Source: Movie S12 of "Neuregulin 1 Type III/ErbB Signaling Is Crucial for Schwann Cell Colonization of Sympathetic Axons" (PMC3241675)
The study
The authors explant superior cervical ganglia (SCG) from mouse embryos onto collagen gels, add nerve growth factor (NGF, 30 ng/ml) to promote axon growth into the gel, and film the cultures. They ask how signalling through ErbB receptors, and their ligand Neuregulin 1 (NRG1), bears on Schwann cell behaviour along these axons.

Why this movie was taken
It shows an explant from an NRG1 type III knockout embryo (E16-18.5); a separate movie (S11) shows the control. Single grey-scale panel with no colour marker; the paper names no fluorescent label for this movie and does not state the contrast method. Axons and Schwann cells are not separately marked, and nothing is labelled in the frames. Imaging starts on the day of explantation (day in vitro 0) and lasts 6 days, one frame every 20 min. Scale bar 100 µm. No clock is printed.

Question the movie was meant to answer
Without NRG1 type III, what do axons and migrating cells do around the explant over six days, and where are cells found?

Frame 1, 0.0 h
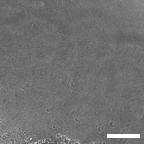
The superior cervical ganglion is a cluster of sympathetic neurons, their glia (satellite cells and Schwann cell precursors or immature Schwann cells) and some fibroblasts. NGF acting through TrkA keeps these neurons alive and drives axon growth, so in this collagen the cut axons should regrow outward from the explant. Schwann cells normally follow axons and depend on them: in other peripheral nerves, NRG1 type III, held in the axon membrane, activates ErbB2/ErbB3 on the glia it touches and supports their survival, proliferation and migration. Because this ligand works by contact, its loss should affect the glia more directly than the neurons, which still receive NGF. The film therefore asks whether axons extend without it, and whether cells move out along them or stay near the ganglion.

At day 0 the ganglion has only just been explanted and outgrowth has not begun. Its granular, refractile edge lies at the lower border, and the gel beyond, roughly 400 µm of it, holds no recognisable axons or migrating cells, even in the close-up. A few small round bodies near the edge are probably cells or debris shed during dissection. Very fine neurites could escape this resolution, but the gel is effectively an empty baseline.

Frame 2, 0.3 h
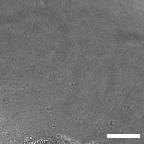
The ganglion has not visibly begun outgrowth after 20 minutes: no axon or migrating cell has crossed its edge, and the gel ahead is still empty. The few small bodies near the explant stay essentially where they were, shifting by no more than the whole field appears to settle, so nothing here shows that they are motile cells.

This quiet is expected whatever the genotype. Freshly cut sympathetic neurons probably have to reseal their axons, rebuild growth cones and respond to NGF before they can push into collagen, which in similar explants usually takes hours. Even an axon growing at a few tens of micrometres per hour would have added only about 10 µm, close to what this image can resolve. The interval therefore says nothing yet about the loss of NRG1 type III.

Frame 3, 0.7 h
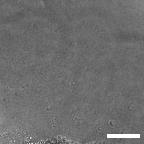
The ganglion is still in its lag phase at 40 minutes: no axon or migrating cell has crossed its edge, and the small bodies in the gel nearby keep their positions. One or two of them look slightly different in outline, but none has advanced or put out a lasting process, so they still read as shed cells or debris rather than migrating glia. The faint parallel lines just ahead of the explant are compression patterns and should not be taken for first neurites.

The neurons are probably still recovering from axotomy and reassembling growth cones inside or at the rim of the tissue, where this contrast cannot show them. With no axons yet in the gel, Schwann cells have no axonal path to follow, so their absence there cannot yet be attributed to missing NRG1 type III.

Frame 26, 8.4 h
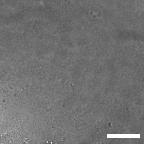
The ganglion seems to round up and pull in its cut edge during these first eight hours, while still sending no resolvable axons into the gel. Its refractile rim draws back by roughly 20 µm, mostly in the first five hours, and nearly leaves view, whereas several small bodies in the gel hold their places, so whole-field drift does not explain it. Actomyosin tension and renewed cell-cell adhesion probably compact the tissue, though a focus change, which may also be why other bodies fade, could contribute.

One body far out in the gel did not come from the ganglion. It lies near the outer edge of the gel from about 4 h, moves some 90 µm inward between 5.0 and 6.3 h, then stops dead. About 65 µm/h followed by complete rest, with no processes, reads as a loose cell or debris swept along in the medium and then settling, not as a crawling glial cell.

The granular texture beside the ganglion could hide very fine neurites, but no process can be followed. Glia still have no visible axonal path, so the effect of losing NRG1 type III remains untested.

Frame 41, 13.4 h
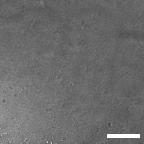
The ganglion has stopped drawing back and still shows no resolvable outgrowth at 13.4 h. Its refractile rim, just at the edge of view, holds its place over these five hours, so the early compaction has probably settled as cell-cell adhesion and cortical tension came into balance.

The speckle just beyond the rim varies from frame to frame without joining into processes that lengthen. Pioneer axons finer than this image can resolve may already be in the gel, since NGF-treated sympathetic explants often begin extending within the first day, but this movie does not show them.

The lone body far out in the gel rests where it settled at 6.3 h and then vanishes within a single 20-minute step, between 11.0 and 11.4 h. It neither spreads nor fades first, so it was probably loose material lifted off again by the medium and not a cell attached to the collagen. Bodies nearer the ganglion stay put, so no glial migration is visible yet, and the role of NRG1 type III remains untested.

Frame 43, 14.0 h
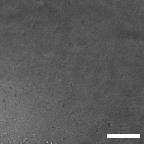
The ganglion did not visibly change over these 40 minutes: its refractile rim holds its place, no process can be followed into the gel, and the small bodies nearby stay where they were. The whole field dims evenly, which points to illumination and not to a change in the tissue.

An axon growing at a few tens of micrometres per hour could have added 10 to 30 µm in this time, so a bundle thick enough to resolve should have shown some advance. Single axons may still be too fine to see here, and the speckle beside the rim, which changes without lengthening in any direction, neither reveals nor excludes them. The stationary bodies continue to look like shed cells or debris, since a migrating glial cell would probably have shifted or changed shape over hours. The effect of losing NRG1 type III on glia therefore remains untested.

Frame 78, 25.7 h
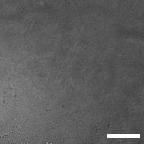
The ganglion still sends no axon that can be followed into the gel at 25.7 h. The granular texture beside the explant, most obvious on the left, has been there since the first hours and becomes no coarser after 20 h, so it is not evidence of first neurites; it is more likely the blurred edge of the tissue and debris around it. The broader brightening beyond this zone is smooth and looks like illumination.

Neurons that have NGF but have not yet crossed the rim are probably still rebuilding growth cones inside the tissue, or extending axons too thin for this contrast to resolve.

The rim barely moves, so the tissue is not spreading. The shed bodies in the gel keep their places exactly, though some fade, and no new cell body emerges from the ganglion. Glia that follow axons would be expected to wait for them, so the absence of migrants at one day says nothing yet about the loss of NRG1 type III.

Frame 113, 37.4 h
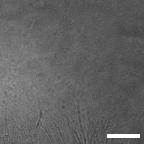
The sympathetic neurons are now clearly regrowing axons into the collagen, so outgrowth does not need NRG1 type III. Fine parallel fibres become followable beside the explant at about 31 h, reach roughly 60 µm into view by 33 h and about 125 µm by 37.4 h. This advance, some 10-20 µm/h, suits NGF-driven growth cones pulling through the gel. The fibres fan outward, and the thicker ones are probably several axons bundled by adhesion.

A single motile cell also leaves the explant. It appears at the tissue edge, to the left of the first fibres, at about 35 h, irregular and changing shape, and then shoots out as a slender body about 50 µm long whose centre is some 90 µm into view by 37.4 h. That is about 35-40 µm/h, faster than the axon front, and it travels where no fibre can be resolved, so it may crawl on collagen or on neurites too fine to see. It could be a Schwann cell or a fibroblast; nothing marks which. The shed bodies stay exactly in place, so its movement is its own. So at least one cell can leave the ganglion and move fast without the ligand.

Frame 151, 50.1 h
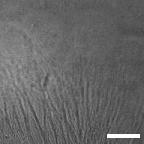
The sympathetic neurons keep building a dense axon fan without NRG1 type III, while the cell that left the explant divides near its leading edge. Followable axons advance from about 125 to at least 200 µm into view, with fainter fibres farther out, and now span most of the explant's visible front. Axons probably keep adding to and thickening the bundles as NGF drives later growth cones outward along pioneers.

The cell slows abruptly at about 38 h, some 110 µm into view, contracts with side processes at 39.4 h, rounds up at 40.1 h and by 40.4 h is two round, refractile bodies side by side, the look of a mitosis just completed. The daughters flatten and move outward in tandem, stretching to 40-55 µm between centres at 43.8-46.1 h while a thin strand often joins them, then closing up again. The leader lies about 190 µm into view at 50.1 h, 80 µm in ten hours, far slower than the first dash. Its pair of bodies is therefore two cells, not one lobed cell.

If they are Schwann cells, division does not strictly need this ligand. They could also be fibroblasts. No other clear migrant accompanies the axons.

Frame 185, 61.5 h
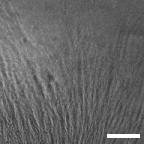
The sympathetic neurons keep extending axons without NRG1 type III, and this outgrowth now overtakes the two daughter cells. Near the middle of the fan, followable fibres lengthen from about 200 to over 300 µm into view (roughly 10 µm/h), and on the left they approach the far edge. Later axons probably fill in the fan by growing along pioneers.

The daughters have stopped advancing. They curl together into a hook at 52-54 h, stretch along the fibres at 55.8 h, separate by about 40 µm at 58.8 h as the rear one slips back, and close up again, the front one ending within about 15 µm of where it began. They remain motile but gain no ground.

The matrix itself now begins to move. Shed bodies near the explant that had been fixed for two days shift toward the ganglion by about 15-25 µm, and the axon texture moves the same way at roughly 1 µm/h, while a small body farther out, ahead of most axons, stays put. Axons adhering to collagen probably put it under tension and draw it in, although cells inside the ganglion could pull too. No stream of cells follows the axons, compatible with impaired glial migration.

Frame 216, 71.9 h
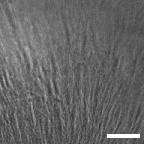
The sympathetic neurons keep extending axons without NRG1 type III, and the fan now nearly spans the gel in view. Near its middle, followable fibres advance from just over 300 µm to almost 400 µm, roughly 5-10 µm/h, while the gap to their left fills with new ones. Later axons are probably still joining bundles laid down by pioneers.

While tips advance, the network behind them is drawn toward the ganglion at about 1.5 µm/h, and up to 3-4 µm/h on the left. The pull now reaches the small body farther out, which moves inward by about 20 µm and fades as axons cross it. Tension carried along the growing bundles and into the collagen is the likely cause.

The two daughter cells slip back by roughly 15-30 µm, mostly before 67 h, and then become hard to tell from thick dark fibres. Their retreat matches the movement of the network around them, so they are probably being carried with it and need not have reversed polarity. Nothing shows that they died.

Axons and migrating cells remain uncoupled: the network grows but no stream of cells populates it, still compatible with impaired glial migration.

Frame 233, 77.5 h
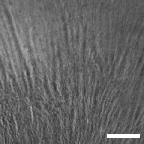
The sympathetic neurons are now consolidating their axon fan as well as extending it. On the left flank, fragments of fibre join into long bundles followable almost from the mid-field to the far edge, and the sparse right flank gains several oblique fibres, mostly from about 75 h. Later axons probably thicken these tracks by adhering to pioneers, which makes them resolvable, though a deeper focal plane could reveal existing ones too.

The whole fan is being drawn toward the ganglion, at about 1-2 µm/h in its middle and outer parts and more slowly close to the explant, so the inner network is being compressed or packed. A dark segment on the left shifts inward by roughly 15-20 µm along its bundle, at the pace of the fibres around it. It is therefore being carried and gives no sign of a cell crawling back. Straightening of the left bundles fits such tension.

The dark patch on the right gives way to fibres, so it was probably a bundle out of focus, not a cell. Nearer the explant the fibres blur into a granular mesh, but no cell bodies can be tracked leaving it, and the earlier daughter cells cannot be re-identified. Axon growth without NRG1 type III still brings no visible stream of cells.

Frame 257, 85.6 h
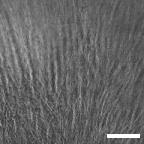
The sympathetic neurons have now carried the axon fan across the gel in view: fine central fibres reach the far edge, over 400 µm out, where the gel was mostly smooth at 77.5 h. The leading growth cones have probably left view, so their speed can no longer be read. Behind them, axons are probably still joining bundles. A pair of thick fibres left of centre sharpens from about 83 h, though focus may contribute. Thin oblique fibres persist across the main direction nearer the ganglion, perhaps axons switching between bundles.

The fan continues to be drawn toward the ganglion at 1-2 µm/h, except next to the explant, where it has nearly stopped. The dark segment on the left rides inward with its bundle until about 80 h and then merges into it, which favours a crossing or thickening over a cell.

A compact, irregular structure in the outer central fan is likewise carried inward, by about 10 µm, before it blends into the fibres at about 84 h. It could be a stationary cell or tangled axons, since no cell outline is resolved. No stream of cells follows the axons, although this dense mesh could now hide slender glia.

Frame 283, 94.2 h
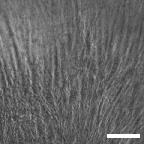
The sympathetic neurons now seem to be reorganising their axons into thicker tracks more than extending the fan, which already crosses the view. On the right flank, oblique fibres merge into long, darker bundles, clearest from about 91 h, and a bundle at the far left becomes followable to near the outer edge. Adhesion between neighbouring axons, with tension straightening them, probably drives this. That tension has a visible sign: the middle and outer fan moves toward the ganglion at about 1.5 µm/h. The thick pair left of centre loses its identity around 88 h, and similar fibres run slightly to either side by 94 h, so axons may be regrouping, though focus could contribute.

A dark, spindle-like structure about 50 µm long stands out in the outer central fan from about 90 h, near where the compact one blended in. It drifts inward by about 10 µm, at the pace of the fibres around it, and a knot of contrast closer to the ganglion persists in place. Neither moves independently, so both could be settled cells or bundle crossings. Without NRG1 type III, axons still mature into bundles with no visible cell stream, though slender glia could be hidden among them.

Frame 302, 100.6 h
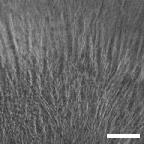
The established axon fan keeps being hauled toward the ganglion while its texture grows finer, with no clear second front of axons. The middle and outer network moves inward at about 1.4 µm/h, and the inner part near the explant has come to rest. On the left and left of centre, fibres become less aligned and more mesh-like, and the outer limit of this mesh advances by only about 10-25 µm. Later axons may be filling in between older tracks, bundles may be separating into finer fibres, or focus may be shifting. In olfactory explants, a pull from the contracting explant unzips bundles (PMC5478281), which is a plausible reading here too. The thick fibres left of centre do break up into finer ones, while the far-left bundle, the right-flank bundles and the oblique fibres near the ganglion remain.

The spindle-like structure in the outer central fan blurs into fibres after about 97.6 h without travelling outward, which weakens its reading as a settled cell. A compact dark body about 10 µm across comes up in the outer gel left of centre from about 96 h, nearly stationary so far; it could be a cell or a gap between fibres. No cell can be followed moving outward along the axons, but the denser mesh makes slender glia harder to exclude.

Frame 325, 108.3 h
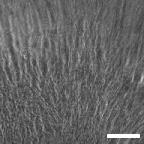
The axons on the left of the fan now sort into separate bundles while the fan is still drawn toward the ganglion. The fine mesh there resolves from about 103 h into parallel tracks roughly 20-30 µm apart, and by 107-108 h several can be followed into the outer gel. Adhesion between neighbouring axons, with tension along them, probably gathers loose fibres this way, though a shift in focal plane could also reveal existing bundles. The network moves inward at about 1.5 µm/h in the middle and outer gel and is still beside the explant.

The compact dark body in the outer gel left of centre now appears to move toward the ganglion, by about 70 µm at roughly 9 µm/h. That is several times faster than the fibres around it, so simple carriage does not explain it. It is faint around 102-104 h, so its identity is not certain throughout. It could be a cell crawling inward along the axons, or the moving apex of two bundles zipping or unzipping.

On the right flank, some long oblique bundles lose contrast, while a short refractile streak strengthens at the edge of view from about 104 h. It stays put and is cut off, so it could be a bundle or a cell. No cell is seen moving outward, although slender glia could be hidden.

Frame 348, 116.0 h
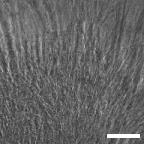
The axon fan keeps remodelling rather than extending as a whole, with some bundles held while the network between and behind them becomes finer. On the left, two or three long tracks persist in the outer gel, but the inner parts of their neighbours, separate at 108 h, break up into dense mesh. The mesh boundary moves outward by roughly 30-40 µm although the fibres themselves still move inward at about 1 µm/h, so the boundary marks a change of arrangement and not fibres being carried out. Later axons probably fill the gaps between older bundles, or bundles unzip and exchange fibres; a slow focus shift could look similar. The sorting seen on the left is therefore not a lasting state.

The compact dark body left of centre continues toward the ganglion by about 35 µm until 110 h and is then lost in the mesh, so it cannot be settled whether it was a cell or a bundle junction.

In the outer central fan, a thick fibre becomes more continuous, and on the right an oblique one sharpens by about 114 h, compatible with continued bundling. The refractile streak at the right margin fades into longer oblique fibres by 116 h, which favours a bundle over a cell. Nearly five days without NRG1 type III still bring no visible outward stream of cells, although the thickening mesh could hide slender glia.

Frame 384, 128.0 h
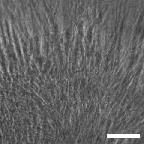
The axons on the left flank are settling back into discrete bundles as the pull toward the ganglion fades. From about 122-124 h, two tracks roughly 20 µm apart sharpen and straighten until each can be followed for 100 µm or more, in the places they already held at 116 h. Adhesion between axons and tension along them probably consolidate these existing tracks, though a focus change could contribute. A thin oblique fibre meets them at about 118-122 h and is gone by 124 h, perhaps an axon switching between bundles.

The outer and middle fan now moves inward at only 0.5-0.8 µm/h, about half its earlier pace, and the fibres next to the explant creep slightly outward. The network and the stretched collagen are probably coming into mechanical balance. In the outer central fan, fine fibrous texture still spreads outward, probably as later axons fill in along older ones. The thick bundle on the right meanwhile loses contrast among finer fibres, so bundling is not uniform.

A branched spot right of centre drifts only with the network and then fades, more like a fibre crossing than a migrant. Without NRG1 type III, no stream of cells becomes visible, although slender glia could be hidden.

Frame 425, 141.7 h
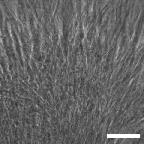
The axon network is still remodelling in place at almost six days, so without NRG1 type III it persists, with no sign of general collapse or beading. The long inward pull has essentially ended: only the outermost gel still creeps toward the ganglion, at about 0.3 µm/h, so tension and the resistance of the collagen have probably come into balance. On the left flank, the two main bundles keep their positions. A neighbouring track becomes continuous from about 132 h, then thins and bends, while the next one loses definition after 137 h. Adhesion and tension probably hold some bundles together as others loosen or exchange axons. Fine fibres also sharpen near the outer edge and on the right, mostly after 137 h. Later axons may be filling in there, but the near-simultaneous change over a wide area makes a focus shift a serious alternative.

A dark patch roughly 15-20 µm across, beside the left bundles, deepens at about 130 h and stays in place to the end, paling only slightly. It could be a settled cell or a gap between fibres, but it is not a migrant.

Overall, axons grow robustly while only one cell was clearly followed out of the explant, and it divided once and stalled. This fits poor glial migration without the ligand, though slender glia could be hidden in the mesh.

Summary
In this explant, sympathetic neurons regrow cut axons into collagen, driven by NGF through TrkA, while Schwann cells would normally use those axons as tracks and as a source of contact-bound NRG1 type III. Over the first 8 h the ganglion's rim draws back about 20 µm, probably by compaction, and no axon can be followed at 25.7 h. Axons appear from about 31 h, advance at roughly 5-20 µm/h, pass 300 µm by 61.5 h and cross the view by 85.6 h. One motile cell leaves the explant edge at about 35 h, covers some 90 µm in under three hours, rounds up and divides at 40.4 h. Its two daughters move about 80 µm farther by 50.1 h, stall as axons overtake them, and are lost by 71.9 h. From about 47 h the axon network and bodies lying in the gel are drawn toward the ganglion at 1-2 µm/h, locally more, until about 120 h, probably by tension in axons and matrix. Bundles form, loosen and reform meanwhile. At 141.7 h axons still fill the gel.

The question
The movie answers the question partly. Axons clearly grow and persist without NRG1 type III: the gel is empty at 14.0 h, carries a fan at 61.5 h and is filled at 100.6 and 141.7 h. Cell migration is sparse: one cell and its two daughters (35-71.9 h), in the left-central gel, and no stream of cells along the axons. In the control (Movie S11), three refractile cells are already outside the ganglion by about 43 h and others appear up to roughly 300 µm out by about 78 h. That fits poor Schwann cell migration in the mutant. However, these are single explants, framed differently, cells are unlabelled, and the late mesh, equally granular in both, could hide slender glia. The ganglion is almost out of view, so cells retained there cannot be seen.

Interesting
First, the one migrant moves fast, divides and then makes no further ground once axons surround its daughters; their slip back matches the movement of the network, so they were probably carried. In related SCG explants, blocking proliferation early prevents Schwann cells from colonising axons (PMC3445819). If this is a Schwann cell, neither leaving nor dividing strictly needs the ligand, but sustained movement might. The division is clear, the identity unknown. A Sox10-driven reporter, with and without soluble NRG1, would test this.

Second, the whole network is hauled inward by roughly 50-100 µm, strongest in the middle and outer gel. Bodies lying in the gel, fixed until about 44-47 h, move too, so stage drift or axon retraction alone does not explain it. The control shows no such pull; its network creeps slightly outward. It may reflect contractile axon bundles, a softer gel or fewer cells; one explant of each cannot say. In olfactory explants, a pulling explant unzips axon bundles (PMC5478281), which could explain why bundles here break up and reform. Beads in the gel, myosin inhibition and several explants per genotype would test this.

Third, resolvable outgrowth starts at about 31 h, whereas in S11 axons are in view by about 22-25 h although its ganglion edge lies outside the frame. This could be slower recovery, explant age (E16-18.5) or focus. Labelled axons in matched explants would show whether onset really differs.

